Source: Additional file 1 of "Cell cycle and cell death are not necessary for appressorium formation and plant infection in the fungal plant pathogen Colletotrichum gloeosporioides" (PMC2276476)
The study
The authors follow nuclei in the fungal plant pathogen Colletotrichum gloeosporioides f. sp. aeschynomene from spore germination to plant infection, and test how the cell cycle and changes in cell shape relate to each other, partly with inhibitors.

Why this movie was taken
It is part of the basic description of early germination. The green signal is Histone1-eGFP, which labels nuclei, over a grey transmitted-light view of the spore; the strain is probably H1-13, the one used for the nuclear analysis. No inhibitor is mentioned. Medium and surface are not stated for the movie; the matching still figure used pea extract on a glass slide. Single panel, one picture every 3 min, 40× magnification, confocal microscope. No scale bar or readable clock, and the time since induction is not given. Many file frames are repeats. The spore sits in a different place in the last frame, so the view may shift or cut. Flat rectangular patches are not biological.

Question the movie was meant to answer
What does the nucleus do during early germination, and when, relative to any change in the spore's outline?

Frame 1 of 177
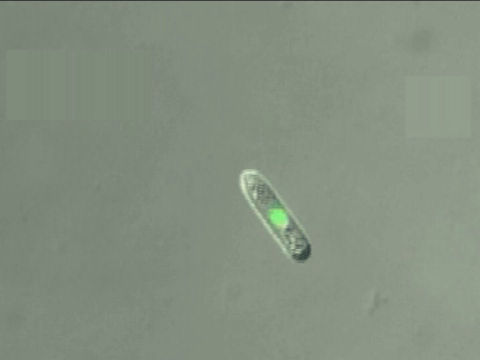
The system is a single conidium, the asexual spore of *Colletotrichum gloeosporioides* f. sp. *aeschynomene*: one walled, rod-shaped cell that carries its own reserves and must break dormancy to infect a plant. In *Colletotrichum* generally, a germinating conidium takes up water, restarts metabolism and mobilises stored lipid and glycogen. It typically divides its nucleus, lays down a septum, and sends out a germ tube that can end in an appressorium, the cell that breaches the host surface. Polarised growth needs the wall softened and rebuilt at one site, while mitosis runs on the cell-cycle clock. The experiment asks how these two programmes are ordered, using Histone1-eGFP bound to chromatin to report the nucleus and transmitted light to report the cell's outline.

At the start, the spore holds one nucleus, a compact, rounded Histone1-eGFP mass near mid-cell, so it is probably in interphase; the near-saturated signal cannot separate G1 from G2. Granular cytoplasm, probably rich in lipid droplets and small vacuoles, fills the cell on both sides of it. The wall is smooth and straight-sided with rounded ends, and no septum, swelling or germ tube is visible. The spore has therefore not visibly germinated, although it may already be metabolically active, since time since induction is unknown.

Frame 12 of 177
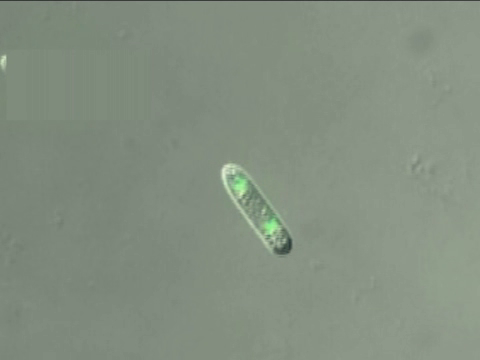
The spore has completed a nuclear division before any visible germination: its single nucleus has become two. Histone1-eGFP stayed one compact mass near mid-cell in three successive pictures, then appeared in the very next one as two smaller, dimmer masses toward opposite ends of the cell, about half a spore length apart. Mitosis best explains this, since each daughter would carry half the replicated chromatin. No metaphase or anaphase figure was caught, so the whole visible separation fitted between two pictures, about 3 min. Spindle elongation, perhaps with cytoplasmic microtubules pulling on the poles, probably drove the nuclei apart along the long axis. The nucleus was therefore probably already in late S or G2 when the movie began.

Granular cytoplasm now fills the space the nucleus left. The wall keeps its smooth rod shape, with no germ tube or clear septum, so here mitosis does not wait for visible polarised growth.

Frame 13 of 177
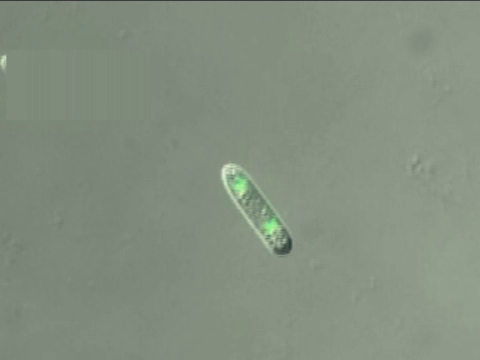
The spore did not visibly change: both daughter nuclei keep the same positions, shapes and Histone1-eGFP brightness, and the granular cytoplasm between them matches grain for grain. Living cytoplasm would normally shift its granules at least a little in 3 min, so this is probably a repeat of the same picture. It therefore cannot show that the nuclei have stopped moving.

The state it holds is still informative. The two chromatin masses are well separated, with no labelled bridge between them, which fits completed segregation. Their slightly uneven outlines could reflect late telophase or early interphase, but the resolution cannot tell these apart. The wall is still a smooth rod with no clear septum or germ tube, so the spore has two nuclei but has not visibly divided its cytoplasm or begun polarised growth.

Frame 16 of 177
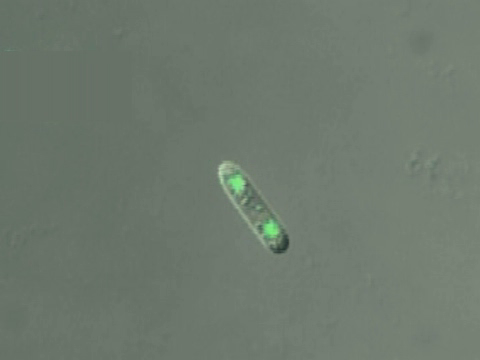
The daughter nuclei are still separating slightly after mitosis, mainly because one of them has moved closer to its own end of the spore while the other has kept its place. Their spacing grew from just under to just over half the spore length, with no measurable lengthening of the cell, so the nuclei moved through the cytoplasm rather than being carried apart by growth. Cytoplasmic microtubules and motors such as dynein probably position them, although late spindle elongation could also contribute.

Both Histone1-eGFP masses look brighter and fuller, which could fit nuclei re-forming and entering interphase. However, the whole picture's brightness and probably its focus changed too, so the signal does not show added histone or DNA replication. The granules between the nuclei have rearranged, supporting the earlier reading that the previous picture was a repeat.

The wall remains a smooth rod, with no clear septum or germ tube, so nuclear positioning continues before visible polarised growth.

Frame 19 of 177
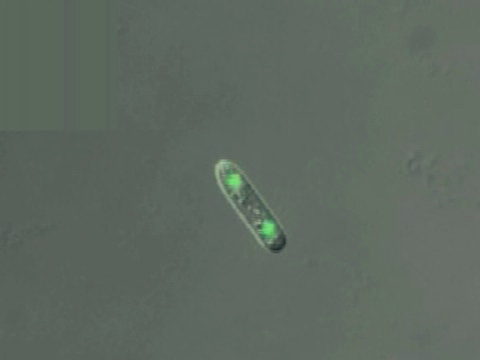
The two daughter nuclei have nearly settled, each toward its own end of the spore. Their spacing is still just over half the cell length, and any further separation is within measurement error. The granules between them have rearranged, so this is a new picture of living cytoplasm and the near-stability is real, unlike the earlier repeat. Segregation was therefore fast and the later adjustment small. Microtubules and motors probably now hold the nuclei in place, leaving mid-cell free of chromatin, where a septum could later separate them.

Both Histone1-eGFP masses look slightly rounder and more even, which fits nuclei re-formed in interphase, although a small focus change could do the same. The spore and nearby debris shifted slightly together, so this is probably drift of the view.

The wall remains a smooth rod of unchanged length, with no clear septum, swelling or germ tube. The spore is still a binucleate cell that has not visibly begun polarised growth.

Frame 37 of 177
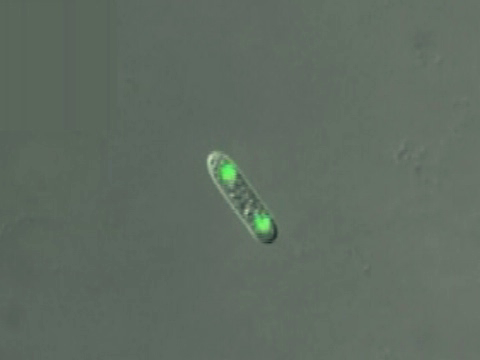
The spore remains a binucleate cell after mitosis, with both daughter nuclei held near its two ends and no second division. The nuclei shifted slightly further apart, then eased back, ending only marginally wider than before and still just over half the spore length apart. This probably reflects small positional adjustments by microtubules and motors, although focus also changed and could account for some of it. The persistent spacing strengthens the view that the nuclei are actively positioned or confined, while granules between them keep rearranging.

Both Histone1-eGFP masses now look compact and rounded, consistent with interphase. One briefly dimmed and spread before recovering as the cell's focus changed, so this was not chromatin loss or a new mitosis, and signal strength cannot reveal DNA replication.

The wall keeps its smooth rod shape and length, with no clear septum or germ tube. A thin septum could be missed at this resolution, but the delay between nuclear division and visible polarised growth has lengthened.

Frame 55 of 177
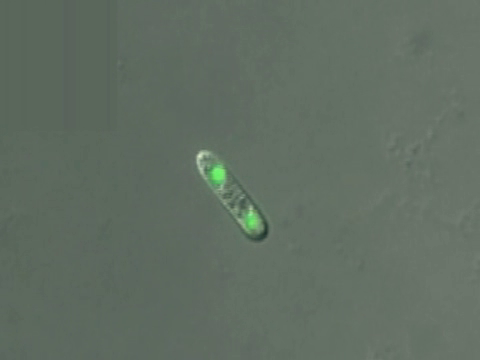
The two daughter nuclei stop separating and draw slightly closer, because one of them eases toward mid-cell while the other keeps its place; the spore stays binucleate and ungerminated. After an initial hold, their spacing narrows by a little under a tenth across successive pictures. One nucleus ends about 4% of the spore's length farther from its own end, whereas the other's distance to its end barely changes and the cell's length is unchanged. A one-sided, progressive shift is hard to explain by tilt, which would foreshorten the whole cell, so it is probably real movement. It probably reflects rebalanced microtubule and motor forces on that nucleus, or pushing by the cytoplasm and its organelles. The nuclei therefore look loosely positioned rather than rigidly anchored.

Both nuclei stay compact, fitting interphase. The nucleus that kept its place has a weaker, smaller Histone1-eGFP signal by the end; with no fragmentation or mitotic figure, its movement out of the focal plane is likelier than chromatin loss.

The granules between them keep rearranging, so the cytoplasm is still active. The wall remains a smooth rod with no germ tube or resolvable septum, further lengthening the lag between nuclear division and visible growth.

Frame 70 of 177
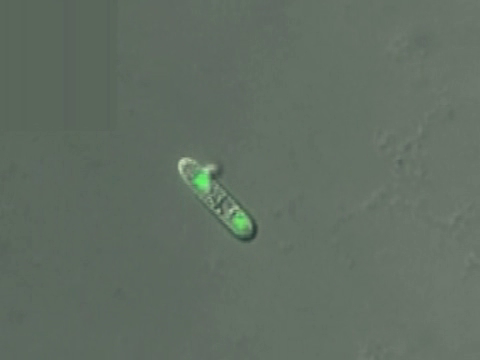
The spore has now germinated: after a lag of about 45 min since mitosis it breaks its rod outline and pushes out a germ tube. A faint bump appears on the side wall directly beside one daughter nucleus, a little in from that end, and one picture later is a distinct rounded bud while the rest of the cell keeps its length. The nucleus beside it is the one that had eased toward mid-cell. Such confined outgrowth suggests that a polarity site has formed there, probably through Cdc42/Rac signalling and actin-guided secretion, so turgor can push out locally remodelled wall. In this spore, mitosis clearly precedes visible germination, although polarity could have been set earlier.

The adjacent nucleus becomes elongated or angular and leans toward the outgrowth, perhaps pulled by the cytoskeleton, but the bud contains no visible Histone1-eGFP. Both nuclei remain single masses, so there is no second division. Whether the nucleus guides the site or is drawn to it cannot be told.

In the picture where the bump appears, a transverse line also first stands out across the cell, midway between the two ends. It is probably a septum separating the daughter nuclei, as expected after mitosis, though coarser clear pockets beside it, probably vacuoles or lipid bodies, could still mimic one.

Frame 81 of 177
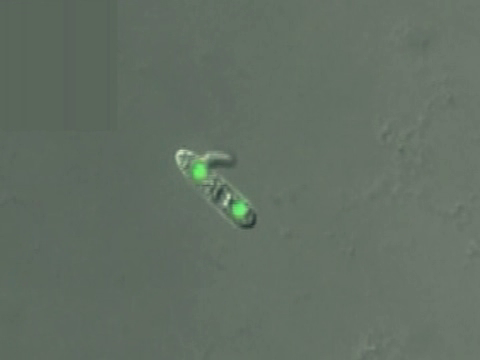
The spore has moved from bud emergence to sustained polarised growth: the outgrowth roughly doubles in about 9 min into a slender germ tube just over a quarter of the spore's length. It lengthens at near-constant width, narrower than the spore, while the spore keeps its size. This fits growth confined to the tip, probably fed by vesicles carried on microtubules and actin, with turgor pushing out the newly made wall.

Both nuclei stay in the spore, still about half its length apart, and no Histone1-eGFP is visible in the tube. Early tube growth therefore needs neither a nucleus inside it nor a second mitosis. The nucleus at the tube's base has become round again, which weakens the earlier idea that it was being pulled toward the bud. Both signals dimmed and spread, then sharpened as focus changed, so this was not chromatin decondensing and recondensing.

The transverse line keeps its place at mid-cell through these focus changes, which strengthens the septum reading. Large clear pockets persist beside it between the nuclei, probably vacuoles enlarging as cytoplasm and reserves are directed to the tube.

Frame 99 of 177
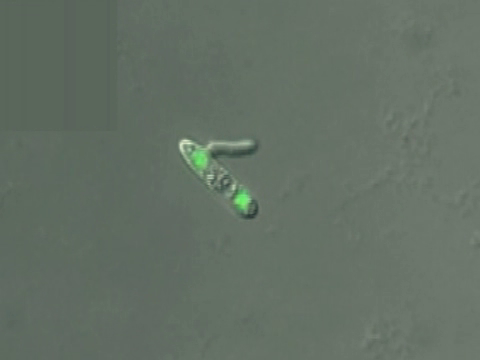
The germ tube keeps elongating while the cell cycle shows no visible advance: in about 15 min it lengthens by about two thirds, from just over a quarter to nearly half the spore's length, at roughly constant width and on a nearly straight course. The steady, step-by-step gain, with no widening of the tube and no lengthening of the spore, strengthens the reading of growth focused at the tip, where wall material is probably being delivered. The tip shows no appressorium-like swelling.

Both nuclei remain in the spore as single masses, and neither enters the tube nor divides. The one near the tube's base slips back toward its own end by about 3% of the spore's length, away from mid-cell, so it is not being drawn steadily into the tube. Outlines and brightness fluctuate with no mitotic figure, and focus could explain this.

The tube's contents look smooth, whereas clear bodies between the nuclei keep changing shape and end as rounded vesicles, probably vacuoles or lipid reserves being remodelled to supply growth. The transverse line stays at the cell's midpoint while both these bodies and the nucleus move. A structure fixed to the wall, most probably a septum, explains this better than chance packing of vacuoles.

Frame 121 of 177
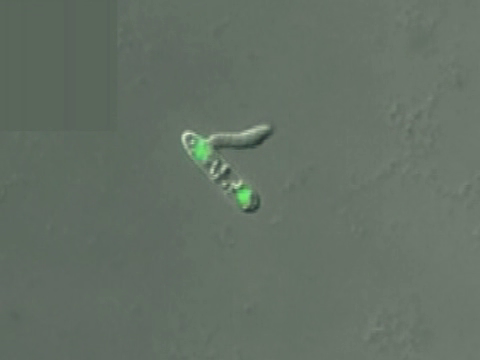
The germ tube keeps growing at its tip but changes direction and slows. It gains about a quarter in length in some 18 min, to roughly three fifths of the spore's length, and its newest part curves away from the spore while the older part stays nearly straight. A bend confined to new growth supports tip extension with the wall behind already set. The vesicle supply centre at the tip has probably shifted to one side, either spontaneously or in response to the surface. The rate falls from about 1.3% to about 0.75% of the spore's length per minute, but a tube tilting out of the focal plane would also look shorter. No appressorium-like swelling forms.

Both nuclei stay in the spore as single masses at nearly the same spacing, with no second division and no entry into the tube. The nucleus near the tube's base ends broader and softer, probably from the focus change that also blurs the spore wall. Clear bodies between the nuclei keep rearranging, probably vacuoles or lipid reserves still being remodelled. The straight line across mid-cell does not move with them and spans the cell's width, as a septum between the two nuclei would.

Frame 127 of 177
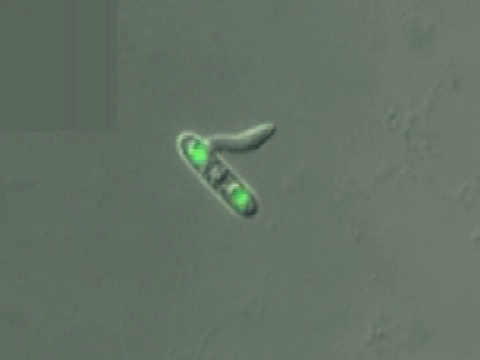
The spore is still growing by tip extension on two undivided nuclei, and little else changes in what amounts to two new pictures. The germ tube gains somewhat under a tenth of its length in about 6 min, much the same pace as before, and keeps its curve. The bend did not straighten or shift, which supports a wall that sets soon after it is laid down. The tip stays narrow, with no appressorium-like swelling.

The nucleus near the tube's base, broad and soft before, is again compact and bright as the spore wall's outline changes with focus. This supports the earlier focus explanation over chromatin decondensing or preparing to divide. Both nuclei keep their spacing, and neither enters the tube.

The rounded clear bodies between them lose their crisp outlines and change arrangement. Vacuoles or lipid reserves are probably still being remodelled, but the focus change prevents reading this as consumption. The transverse line, probably the septum, is less crisp in this focus but keeps its place at mid-cell.

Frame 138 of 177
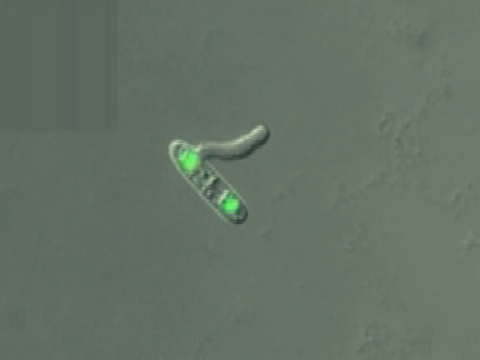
The spore's tip growth slows toward a pause while the cell cycle stays quiet. The germ tube gains less than about a tenth of its length over three new pictures, reaching about seven tenths of the spore's length, and its established curve holds. The tip changes from tapered to blunt and rounded. This could mean that wall delivery is becoming less sharply focused, as happens before an appressorium forms in *Colletotrichum*, but the end is no clearly wider than the tube, and focus or tilt could produce the same look.

Both nuclei stay in the spore as single masses, still a little over half its length apart. They blur together and then sharpen together with the wall, so this is focus, not chromatin change. The nucleus at the tube's base ends slightly angular on the tube side but does not enter.

Clear bodies between the nuclei keep rearranging, though one persists beside the far nucleus, probably a vacuole or lipid body. The sharper view brings back the transverse line exactly at mid-cell, where it was before the blur, which again fits a septum fixed to the wall.

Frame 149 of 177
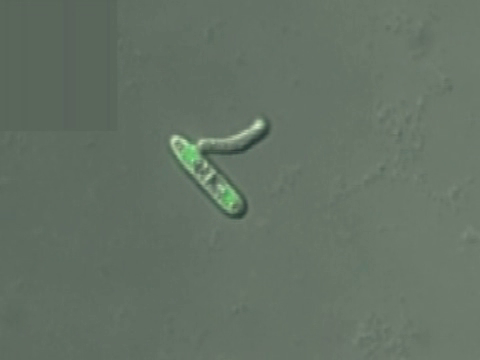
The spore is now nearly paused: tip growth adds little or nothing measurable over three new pictures, about 9 min, and both nuclei remain undivided. The germ tube keeps its curve and about seven tenths of the spore's length. Its blunt tip persists but is no clearly wider than the tube, so slower wall delivery is possible, while a switch to appressorium formation is not supported.

Both Histone1-eGFP masses dim and spread stepwise and together as the spore's wall outline thickens. Focus change explains this best, as in earlier episodes that recovered. Synchronous decondensation or bleaching cannot be excluded, but no mitotic figure appears, the nuclei keep their spacing, and none enters the tube.

The clear bodies between the nuclei keep rearranging, probably as vacuoles or lipid reserves are remodelled. The transverse line between them looks bolder here and crosses the cell from wall to wall at its midpoint, as it has since the bud emerged. That makes a septum the best reading: the tube would then belong to the half with the nucleus at its base. Without a wall stain it is not proven.

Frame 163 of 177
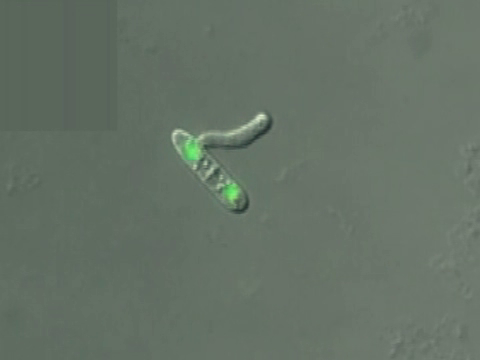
The spore holds its near-paused state: a germinated cell with two undivided interphase-like nuclei and a tube that adds no measurable length in about 12 min. The tube keeps its curve and about seven tenths of the spore's length. Its rounded tip has not widened into an appressorium, so tip wall delivery is probably low, although slow growth or growth out of the focal plane could be missed.

Both Histone1-eGFP masses return together from dim and diffuse to compact and bright in a single step, just as the spore's wall outline thins. This confirms focus as the likeliest cause of the earlier dimming and argues against bleaching or decondensation. The nuclei keep their spacing, and the one at the tube's base stays in the spore.

The transverse line is still at mid-cell after the refocus, straight and full-width, although its apparent thickness changes with the clear bodies beside it. Its fixed place through a large focus change fits a rigid septum better than cytoplasm between vacuoles, which should shift as they do.

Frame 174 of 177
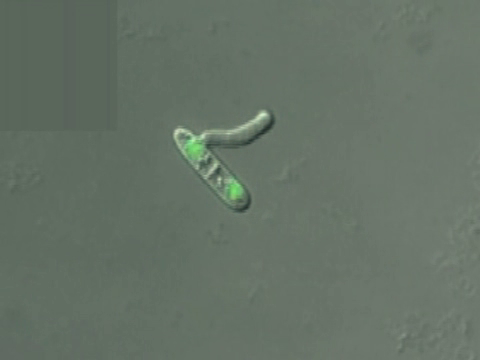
The spore holds its near-paused, binucleate state, with the mid-cell region still its most active visible part. Rounded clear bodies there, probably vacuoles or lipid bodies, keep changing shape and arrangement: one beside the nucleus at the tube's base becomes distinctly round, then loses that outline.

The transverse line between the nuclei stays at mid-cell, within about 1% of the spore's length, while these neighbours change. It is therefore most probably a septum that has divided the spore into two compartments with one nucleus each; only one of them bears the germ tube. Its apparent thickness still varies with the bodies pressed against it, and no wall label confirms it.

The germ tube adds no measurable length, and its blunt tip does not widen into an appressorium. Both nuclei keep their spacing and stay in the spore as single masses. Their Histone1-eGFP signal ends slightly softer as the wall outline sharpens, so a focus change is likelier than chromatin decondensing or preparing to divide.

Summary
A *Colletotrichum* conidium runs two programmes: a cell-cycle programme that divides its nucleus and a polarity programme that builds a germ tube. Here they ran in sequence. At frame 1 the smooth, rod-shaped spore held one central Histone1-eGFP nucleus. By frame 12 mitosis had given two, which settled a little over half a spore length apart by frame 19, probably positioned by microtubules and motors. The spore stayed binucleate and unchanged in outline through frame 55, while one nucleus eased slightly toward mid-cell. Between frames 55 and 70 a bud broke out of the side wall beside that nucleus, and a straight line, most probably a septum, became visible across mid-cell. Tip growth extended the tube to just over a quarter of the spore's length by frame 81, about three fifths by frame 121 and about seven tenths by frame 138, slowing until it nearly paused. Neither nucleus divided again or entered the tube, while vacuoles or lipid bodies between them kept rearranging.

The file holds 49 distinct pictures. At 3 min each, mitosis fell between about 6 and 9 min, the first bump appeared at about 54 min, some 45 min later, and the movie spans about 2.4 h.

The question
The nucleus divides once, before any visible change in the spore's outline. The movie answers this clearly for one spore: one nucleus at frame 1, two by frame 12, a smooth rod with two nuclei through frame 55, and the first bud by frame 70. Afterwards both nuclei stay in the spore while the tube grows (frames 81, 127, 174). The paper's second movie repeats the order: one spore divides its nucleus long before its tube appears, and its neighbour already has two nuclei before it buds.

It answers only partly how the two events are linked. Order does not show that mitosis is required for germination; that needs the inhibitors. In *C. fructicola*, hydroxyurea-treated conidia still germinated normally, so the link need not be causal in the genus (PMC13115315). Mitotic figures were not caught, polarity could have been set before the bud appeared, and without time since induction, the start of the cell cycle cannot be placed.

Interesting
The tube emerged beside one daughter nucleus, which had moved slightly inward beforehand and briefly looked elongated toward it. Both spores in the second movie also put out a tube near a nucleus. The nucleus might help choose the site, or the site might draw the nucleus. The closeness is clear, but causation is a guess. Score many spores, label a polarity or actin marker with the nuclei, and displace nuclei with a microtubule drug.

The tube grew to about seven tenths of the spore's length without a nucleus, then slowed with a blunt tip. In the second movie, the nucleus near the tube's base divided again about 85 min after budding, when the tube was about as long as the spore, and one daughter moved into the tube. This movie ends about 90 min after budding, so the spore may be waiting for that division, or the tip may be preparing an appressorium. The missing nucleus is fairly certain; the cause of the pause is not, and tilt could hide growth. Film longer, in three dimensions, on inductive and non-inductive surfaces.

A straight, full-width line stayed at the exact midpoint of the spore from about frame 66, unaffected by focus, moving vacuoles or shifting nuclei. It is most probably a septum giving each nucleus its own compartment, leaving only one to feed the tube; stained wild-type *C. gloeosporioides* conidia show one septum (PMC10931812). Confidence is fairly high that it is a fixed cross-wall, but low on when it formed, since granules could hide an earlier, thinner one. Calcofluor would time it; photobleaching would test whether the halves still exchange cytoplasm.

